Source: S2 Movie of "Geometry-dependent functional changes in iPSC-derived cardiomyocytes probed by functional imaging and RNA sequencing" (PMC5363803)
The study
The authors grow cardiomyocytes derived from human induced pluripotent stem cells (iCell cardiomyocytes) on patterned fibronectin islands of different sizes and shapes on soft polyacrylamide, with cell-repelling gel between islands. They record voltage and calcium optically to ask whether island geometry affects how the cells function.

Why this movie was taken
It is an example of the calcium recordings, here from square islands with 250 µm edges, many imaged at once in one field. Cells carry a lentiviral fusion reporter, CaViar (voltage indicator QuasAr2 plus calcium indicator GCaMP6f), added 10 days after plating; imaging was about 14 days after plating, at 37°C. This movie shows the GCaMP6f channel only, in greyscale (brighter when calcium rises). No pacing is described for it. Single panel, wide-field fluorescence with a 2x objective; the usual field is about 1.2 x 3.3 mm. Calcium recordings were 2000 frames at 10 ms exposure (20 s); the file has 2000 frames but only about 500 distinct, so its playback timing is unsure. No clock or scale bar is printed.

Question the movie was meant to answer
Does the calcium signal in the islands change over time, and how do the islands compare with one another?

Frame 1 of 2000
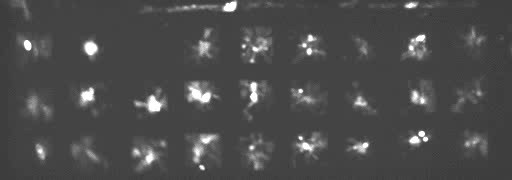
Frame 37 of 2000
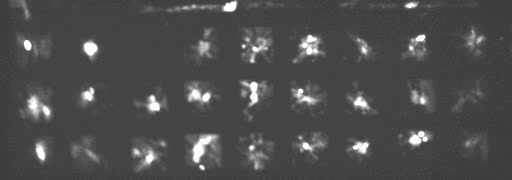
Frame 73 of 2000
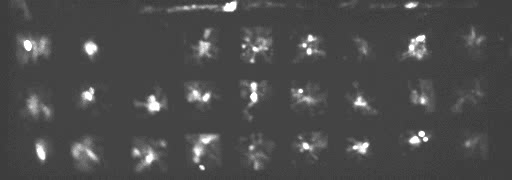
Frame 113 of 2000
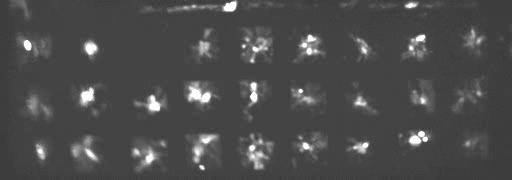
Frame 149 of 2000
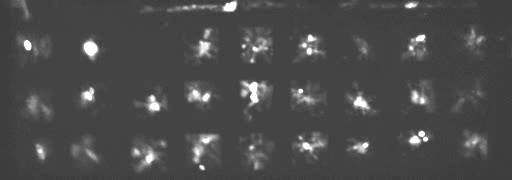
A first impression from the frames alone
A well-labelled island with steady calcium while its voltage reportedly oscillates. Seen: this island has clear reporter signal, including a bright centre, yet looks the same in every sampled frame while its neighbours cycle. From the earlier summary, not visible here: the companion voltage movie shows fast, shrinking oscillations in what appears to be the same island. Inference: the cells may sit depolarised, so L-type channels are inactivated and only small oscillations remain; or calcium may be held high with GCaMP6f saturated; or release may be uncoupled from voltage. Each differs from a merely quiescent patch.

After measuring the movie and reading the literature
One heart-cell island races, fades, then stays flat
One of 26 islands of human heart cells sped up while its electrical beats shrank to about a fifth, and in the calcium recording that the paper says followed immediately it alone had no shared beat, though a few separate spots in it still flickered.

Of 26 cell-covered islands in this field, one, third in the bottom row, has no shared calcium beat. Its mean signal changes by 5.6%; the other 25 change by 52-225%. The first reader was right about that, but not that every frame looks the same. One edge spot fires 11 transients, one spot flickers, and one brightens while flickering.

What is not established should come first. No membrane potential, calibrated calcium, pacing or simultaneous record is available. The order of the two recordings is taken from the Methods; a beat-phase check could not confirm it. I found no sign of depolarisation in the voltage baseline, though bleaching limits that test.

In the voltage movie this island alone accelerates and fades. Its beat interval falls from 15.5 to 9.6 sampled frames and its amplitude falls to 0.26 of its start, or 0.18 with shorter windows. The other 25 islands keep 0.86-1.23, or 0.76-1.22. According to the Methods, calcium was recorded immediately after voltage. The title's picture of steady calcium during oscillating voltage is therefore not what was recorded: the beat had mostly collapsed before the calcium frames began. A faint rhythm survived to the end, so some leftover oscillation is possible.

Is calcium held high? The two reporters are fused, so their ratio roughly corrects for expression. This island has the highest raw resting ratio of 26 under five ways of measuring it. After correction for position, tested on held-out islands, it is only 1.3-1.8 standard deviations up, with none to two islands above. That suggests high calcium and does not show it.

Nor do the local spots prove that beat failure released single cells. Beating islands r3c2 and r3c6 also contain spots that ignore the island's rhythm, and r2c8 has low pixel-to-pixel agreement because about half its bright pixels do not follow its beat. Such spots may be poorly connected cells. What remains particular to r3c3 is that no bright pixel follows a common beat, against 47-99% in seven islands checked.

The best account is collapse of the collective beat after acceleration. Its cause, whether depolarisation, calcium overload or light injury, is untested.

The paper shows the island in Fig 2a,c but plots none of its traces, excludes islands not beating in both channels, and captions the movie as if all islands beat. Figs 1 and 3, S5, S7 and S10 add nothing on it. The nearest paper I opened reports faster, smaller, then absent calcium transients under aconitine (PMC5215924). What is left as new is one undrugged instance, without a replicate.

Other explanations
1. Small or calcium-poor voltage beats continue and calcium is uncoupled (about 15%). For: a faint voltage rhythm remains (period about 9.7 frames) and two calcium spots flicker at 9-12 frames. Against: the two spots are not coherent (best lagged r -0.20, null 95% 0.29), and voltage amplitude was already down to 0.18-0.26. 2. Calcium was already high and flat throughout the fast voltage beats (about 15%): no calcium record exists for that time. 3. Saturated GCaMP6f as sole reason (about 5%): resting signal is 0.21-0.31 log below the predicted beat peak and local rises occur; saturation in some cells is possible. 4. Island arrested at a normal resting potential with ordinary calcium (about 5%): not excluded, since the corrected calcium excess is modest; but acceleration before failure argues against. Light injury or heating is a possible trigger of the main account, not a separate outcome: several islands quicken in S1 but 25 of 26 keep 0.76-1.22 of their amplitude. The local spots: may be poorly connected single cells, as in r3c2 and r3c6, rather than a result of beat failure. Rejected: wrong island (same layout in both movies and Fig 2a,c), lamp flicker (neighbours and gap lack it), clipping or compression as cause of the missing beat.

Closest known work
Nearest opened: PMC5215924, aconitine on hiPSC-CM: beat frequency rises, calcium transients shrink, and at high dose disappear (data not shown), with arrest. Same: faster, smaller, stop. Differs: drug, and the shrinking is in calcium. Left as new: the sequence without a drug, in voltage, in 1 of 26 islands. PMC1501068 (opened): fast rhythm and calcium overload feed each other in ventricular fibrillation; whole heart. PMC10751953 (opened): hiPSC-CM are depolarised and spontaneously active for lack of IK1; background only. Seen as abstracts only: PMC7070090 (sustained re-entrant waves in hiPSC-CM rings), PMC7909657 (modelled cells that stay depolarised), PMC4161048 (CaViar in zebrafish heart). The search was short and its last query was refused.

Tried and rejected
Results against my reading: held-out, position-corrected resting calcium is not a clear outlier; pair synchrony nearly as low in r2c8, where about half the bright pixels do not follow the beat; off-rhythm local spots in r3c2 and r3c6, so I dropped 'desynchronised' as the main claim, and an earlier comparison with five beating islands was too narrow; no depolarising shift in the voltage trough; beat-phase continuity inconclusive; faint voltage rhythm still present at the end. Also rejected: rotating wave (zero lag at the sampled rate; a very fast one could be missed); neighbour light (some glow at the right edge of the r3c3 map comes from r3c4); shared rhythm of the two flickering spots. Automated r3c3 calcium beat counts are noise and were discarded. S3 not quantified.

